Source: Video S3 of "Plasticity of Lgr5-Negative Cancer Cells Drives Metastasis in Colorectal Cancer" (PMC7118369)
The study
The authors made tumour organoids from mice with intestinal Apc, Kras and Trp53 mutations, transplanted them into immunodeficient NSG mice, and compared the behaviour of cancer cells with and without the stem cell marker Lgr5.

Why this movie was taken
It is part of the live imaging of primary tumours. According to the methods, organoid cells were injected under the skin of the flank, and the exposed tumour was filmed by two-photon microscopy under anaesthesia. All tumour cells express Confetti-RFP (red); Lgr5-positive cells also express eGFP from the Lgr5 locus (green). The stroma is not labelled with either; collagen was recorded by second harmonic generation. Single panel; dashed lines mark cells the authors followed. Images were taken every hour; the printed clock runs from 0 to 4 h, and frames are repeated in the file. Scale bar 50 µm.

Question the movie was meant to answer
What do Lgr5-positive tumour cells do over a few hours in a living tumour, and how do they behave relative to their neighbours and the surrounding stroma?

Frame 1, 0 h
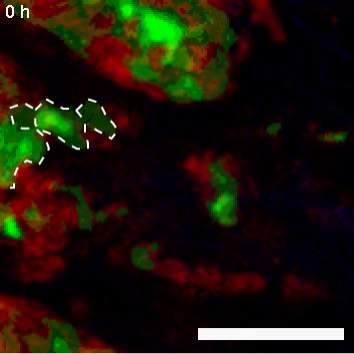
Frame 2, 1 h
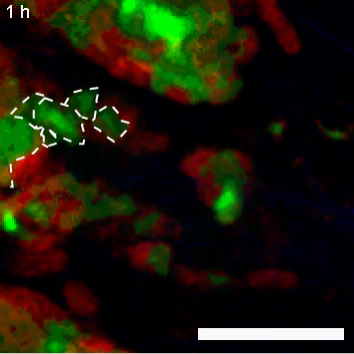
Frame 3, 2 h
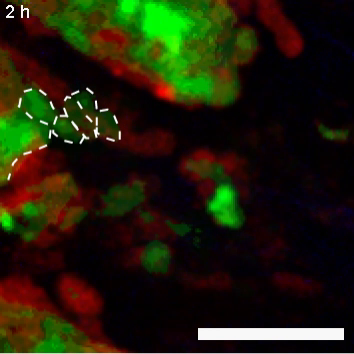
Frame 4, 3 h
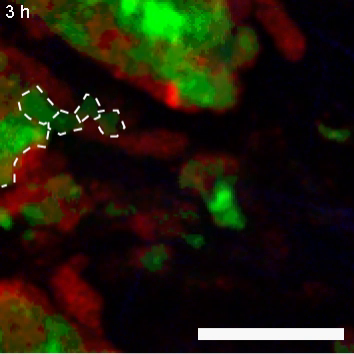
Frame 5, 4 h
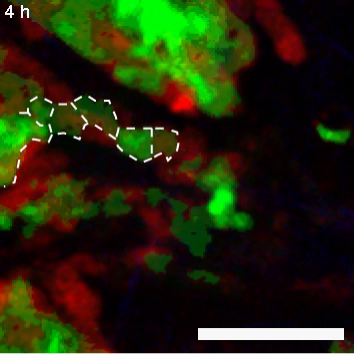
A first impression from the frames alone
The bright cell missing after 1 h may be the bright cell that appears near the tip at 4 h. Seen: a bright eGFP cell sits mid-file at 0 and 1 h, has no clear match at 2–3 h, and a bright eGFP cell appears near the tip at 4 h, between dimmer cells. Inference: one cell may have passed beneath or beside its neighbours, about 25–30 µm over 3 h by eye, so cell order would not be preserved. That would be leapfrogging inside a cohesive strand, not a front cell extending 18 µm in an hour. Established: eGFP is usually stable for many hours, so Lgr5 switching off cannot easily explain the loss at 2 h. Different cells entering and leaving the plane, or a brighter display, remain strong alternatives.

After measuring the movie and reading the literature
One leapfrogging tumour cell, or two different cells
A bright green cancer cell really does fade from a file of cells and another appears near the tip three hours later, but hourly pictures without depth cannot show they are the same cell, and the newcomer arrives in the one frame where other bright spots also appear.

Whether cells keep their order inside an invading tumour strand matters for who leads invasion. The reader proposed that a bright Lgr5-eGFP cell mid-file at 0-1 h is the one near the tip at 4 h. The decisive test, z-stacks or faster frames, cannot be run, so identity is untested; this is one candidate event.

The observation holds. From 1 to 2 h, 5 of 6 bright peaks in this movie persist and this cell is the one that does not, at 0.58 of its gain-corrected brightness, just below the 0.6 cut; over all intervals it is 1 loss of 28. The local maximum goes 199, 165, 94, 90, 93. Dimmer peaks remain 3 µm and 7-8 µm away, so a nearby match is possible but not clear. At 4 h a bright cell appears 28.8 µm away with a predecessor only 0.09 as bright.

Evidence against my own reading is real. This is the only strong loss and the only near-zero gain in the movie, as one travelling cell would predict. Green in the proximal strand falls by about 105,000 units from 1 to 4 h while 87,000 appear distally. The required 9.6 µm/h lies within published velocities. The red pattern from 3 to 4 h correlates at 0.848, so a global plane jump is not shown.

Still, two cells are more likely. Across three crops of the tumour, all 4 bright peaks lacking a bright predecessor fall in the 4 h frame, 4 of 25 against 0 of 50 earlier, though overlap between crops may count some twice. One is an isolated object in mmc2. No intermediate appears at 2 or 3 h. The destination already held a red tumour body covering 83% of the later footprint at 3 h, with a front at x = 188 against an outlined tip near 178, so the outline jump is not tumour advance. Green has a hard floor and a 1.29-fold gain step at 4 h, which may explain the dim leading cell but not the bright one. Z was corrected by hand.

Fig 2C prints this strand without tracks between its cells; Fig S2 and mmc6 add no cell order. Overtaking is known in cultured cancer strands (PMC11348062) and vessel sprouts (PMC6594931).

Seen: loss, gain, prior red occupancy, changing display. Inferred: two cells, about 65%. Leapfrogging stays at about 14%. I class the finding as most likely a sampling artefact: an apparent jump made from hourly frames without depth.

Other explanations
1. Leapfrogging by one cell: about 14%. For: the unique loss/gain pairing and green budget; 9.6 µm/h lies within Fig 2H and S2C. Against: not seen at 2 or 3 h, which requires an out-of-plane path; other new bright peaks in the same 4 h frame. Not excluded.
2. Gain and green gating reveal an existing cell: about 12%. For: floor, AND/OR correction used 'only if necessary', red body at the site. Against: 0.08 to 2.02x floor far exceeds the 1.29x gain. Gating could explain the outlined leading cell (1.00x floor, red 61 then 65), not the bright cell.
3. Rapid Lgr5-eGFP rise in the red cell: about 5%. For: same footprint. Against: rise from near zero in one hour is fast (established knowledge); red there falls 51.5 to 37.3.
4. Bleaching or eGFP loss in the first cell with an unrelated newcomer: about 4%. Against: 5 of 6 neighbouring bright peaks persist 1 to 2 h.

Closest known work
Nearest: PMC11348062 (opened): tracked cells in 3D cancer strands in collagen move towards the tip before division (163 tracked cells) and can replace leaders. Same: cell order in tumour strands is not fixed. Differs: cell line in culture, nuclei tracked, average 0.05 µm/min (3 µm/h) against 9.6 µm/h needed here; no Lgr5.
PMC6594931 (opened): tip-cell overtaking in angiogenic sprouts over 36 h. Same: passing within a cohesive strand. Differs: endothelium, explant.
PMC6176993 (opened by keyword): intravital collective strands with leader cells in breast tumours; no overtaking in the passages read.
PMC7118369 (opened): source; same strand, no cell order.
Left as new only if identity were proved: overtaking by an Lgr5-high cell in a living colorectal tumour, one event.

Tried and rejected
Corrected from my first version: (a) 'graded fading in place' was too strong; with gain correction it is a drop from 1 to 2 h, then a plateau, so the bright cell did go. (b) The mmc2 1 h 'appearance' was growth/shift of an existing bright cell, withdrawn; only the 4 h object stays. (c) Drift is small in the strand (at most 0.7 px) but the top gland moves 6.1 px from 0 to 1 h. 
Rejected: repeated frames; gain alone for the bright cell; strand drift. Not shown: red subtraction under green (no sharp red step at mask edges); global plane jump (red correlation 0.848). 26% green turn-on is not unique to 3-4 h (23% and 19% earlier). mmc4 has almost no green and cannot test this. The mmc2 3 h floor estimate (90) was an outlier.

